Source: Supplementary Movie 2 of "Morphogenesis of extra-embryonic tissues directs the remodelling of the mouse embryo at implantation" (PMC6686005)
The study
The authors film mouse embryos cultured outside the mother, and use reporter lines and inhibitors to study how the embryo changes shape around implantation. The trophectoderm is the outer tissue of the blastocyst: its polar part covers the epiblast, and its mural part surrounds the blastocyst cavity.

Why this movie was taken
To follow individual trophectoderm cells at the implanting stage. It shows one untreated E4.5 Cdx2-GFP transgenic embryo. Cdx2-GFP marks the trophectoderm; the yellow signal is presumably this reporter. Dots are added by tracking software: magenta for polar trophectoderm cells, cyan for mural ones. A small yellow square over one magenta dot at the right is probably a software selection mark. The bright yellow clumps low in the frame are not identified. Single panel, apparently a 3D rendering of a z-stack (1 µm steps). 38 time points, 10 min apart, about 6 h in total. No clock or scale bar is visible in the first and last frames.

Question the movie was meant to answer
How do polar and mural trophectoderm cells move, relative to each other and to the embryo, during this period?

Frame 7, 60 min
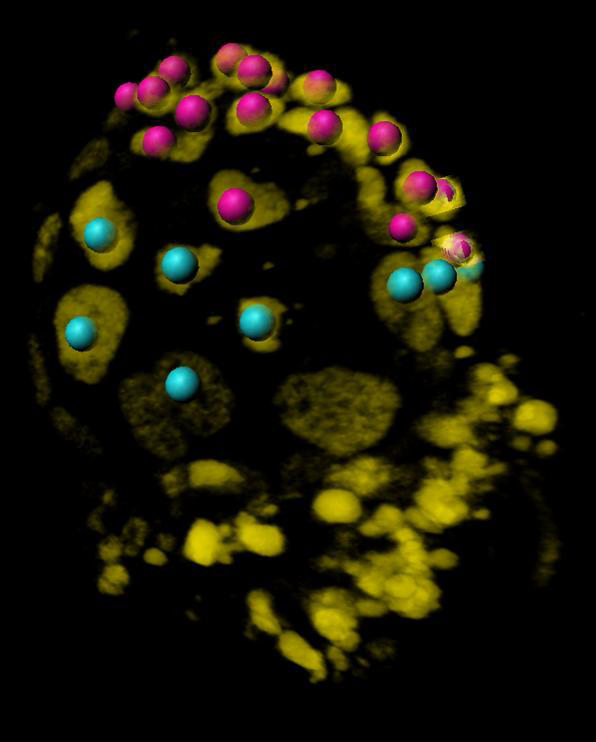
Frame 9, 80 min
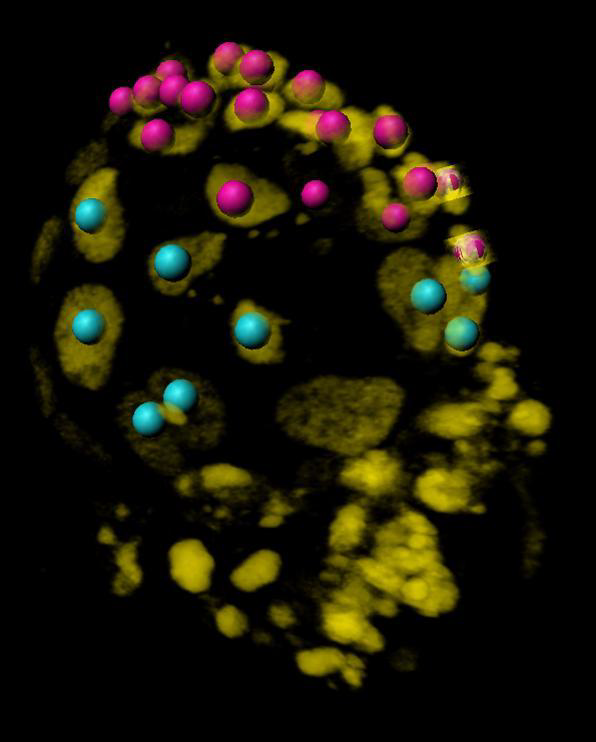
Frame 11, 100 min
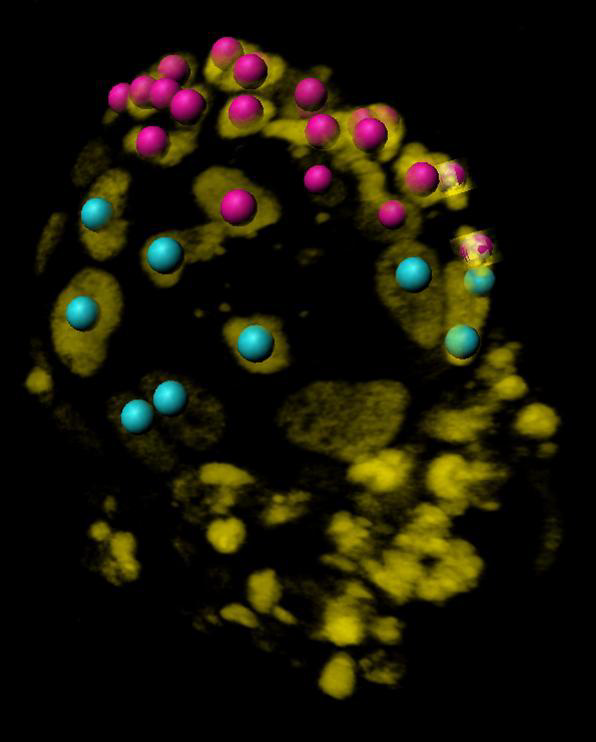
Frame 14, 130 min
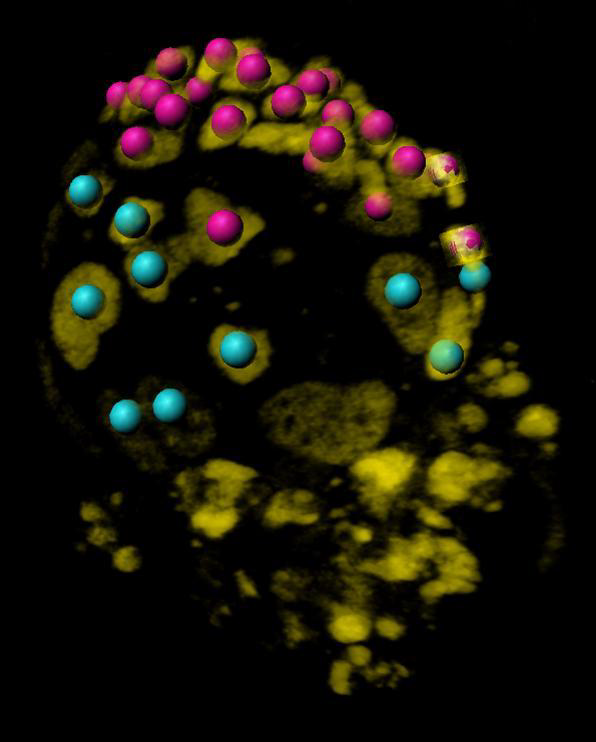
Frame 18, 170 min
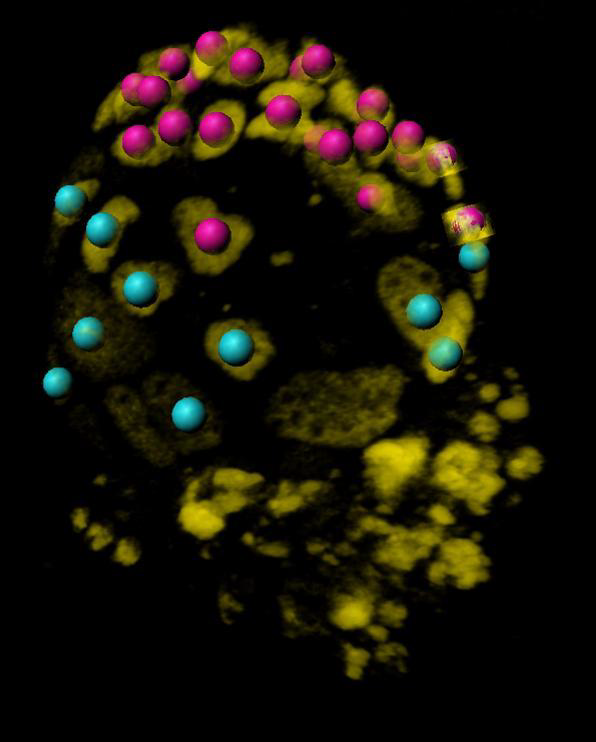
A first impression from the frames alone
Several mural cells divide within about two and a half hours, one well away from the polar cap. Frames: a mural nucleus is replaced by two at 50-60 min, another disperses and gives two at 110-130 min, and a third, farther from the cap, disperses at 160 min and gives two by 190 min. Knowledge: mural cells away from the epiblast are expected to stop mitosis and endoreduplicate. Inference: exit from mitosis is not complete at this stage in culture, and local division, rather than supply from the polar cap, can populate this part of the wall. With so few tracked mural cells this is a high local frequency, but it is one embryo.

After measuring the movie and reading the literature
Blastocyst outer-wall cells still divide in culture
In one filmed mouse embryo at the implanting stage, three of five tracked nuclei in the left and front of the outer wall, outside the labelled polar cap, are each replaced by two within about two and a half hours, and a second embryo of the same stage also shows divisions in this wall.

What cannot be tested comes first: these films carry no epiblast marker, depth, ploidy or DNA-synthesis label, and there is no freshly fixed control. Why the cells divide is therefore inference.

As the mouse blastocyst implants, mural trophectoderm is expected to stop dividing and form giant cells. In this E4.5 Cdx2-GFP embryo, 3 of the 5 tracked nuclei in the left/front mural field are replaced by two between frames 6 and 20. In 2 of the 3 the nuclear GFP first disperses, as at nuclear envelope breakdown. The clearest falls from a median of 93 to 26-33 for three frames before two nuclei of 71 and 99 appear. The earliest has no dispersed phase and falls on a continuity break; I accept it with less confidence. The parents lie about 33, 17 and 37 um from the nearest tracked cap dot in projection, so two of three, not one, are well away from the cap.

The second E4.5 Cdx2-GFP film shows two mural divisions, one of them beside the cap, and one probable, by eye and without a denominator. The E3.5 film shows several, as expected.

Several results go against a neat picture. Two large lower nuclei do not divide in six hours, but one of them starts as bright as the dividing cells, and in Movie 3 a large dim nucleus does divide. GFP level and nuclear size therefore do not separate the two groups, and the whole movie dims. One of three traces is noisy and another is lost to the shift.

Local division 'rather than supply from the cap' is not supported: a cap-edge cell disperses in frames 3-4 and a polar-labelled nucleus then sits in the mural field; the link is inferred. The paper draws cells moved from polar to mural by E4.5. 'High local frequency' rests on 3 of 5 nuclei in one embryo.

The paper prints these divisions in Fig. 1i without discussing them; I read the Fig. S1 legend but did not view its images. The nearest paper opened reports mural cell-cycle genes falling from E4.0, Ki67 gone from mural trophectoderm at E4.5 in vivo, and mural differentiation stalled in culture. These embryos were dissected and cultured in serum medium. The most economical reading is gradual exit from mitosis, perhaps prolonged by culture: a real, unremarked and rather ordinary detail. Phospho-H3 with Cdx2 and an epiblast marker, at recovery and after six hours, would decide.

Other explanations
(1) Cells overlie the inner cell mass and are border cells. Plausible for D2 (17 um), less so for D1 and D3 (33-37 um); not testable without an epiblast marker; about 25% for at least one event.
(2) Entirely a culture or staging lag. For: Ki67 lost from mural TE at E4.5 in vivo. Against: no fresh control here. About 30%.
(3) Recent arrivals from the cap making a last division. For: Fig. 1j draws cells moved from polar to mural by E4.5 and one cap-edge event apparently adds a nucleus to the wall. Against: D1-D3 parents are already in the wall at frame 1, so their origin is unseen. About 35%; compatible with the best explanation.
(4) Overlapping nuclei separating, or a render jump. Against for D2 and D3: dispersal phase. Possible for D1, about 15%, because of the break at frame 6-7.

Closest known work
Nearest opened: PMC9425295. Mural cell-cycle genes fall from E4.0, Ki67 is gone from mural TE by E4.5 in vivo, and mural differentiation does not progress in vitro with Cdx2 maintained. Left as new: only the direct live view of mural mitoses in two E4.5 cultured embryos.
PMC7816124 (opened): phospho-H3 in epiblast and polar TE; cites Copp 1978 and 1979, the classical proliferation work, which I could not open and which may already cover this.
PMC10157138 (opened): mural TE becomes giant cells from E4.5; no mural division in the passages read.
PMC8967280 (not opened; abstract): CDX2 falls in mural TE from E4.0 in vivo.
PMC2697143 (not opened; abstract): p57 inhibits CDK1 and triggers endoreduplication.

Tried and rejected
Paired dots on the lower-left dim nucleus as a division: rejected, the nucleus is unchanged. Fixed-disc trace at (305,210) for the cap-edge cell missed it (values 0-6); images used instead. D1 trace uninformative across the frame 6-7 shift; D2 trace noisy. Automatic areas are distorted by dots and by merging nuclei. GFP brightness as a separator of dividing cells: rejected (and a check by eye). Two searches for Copp's work found no openable copy. No duplicated frames.

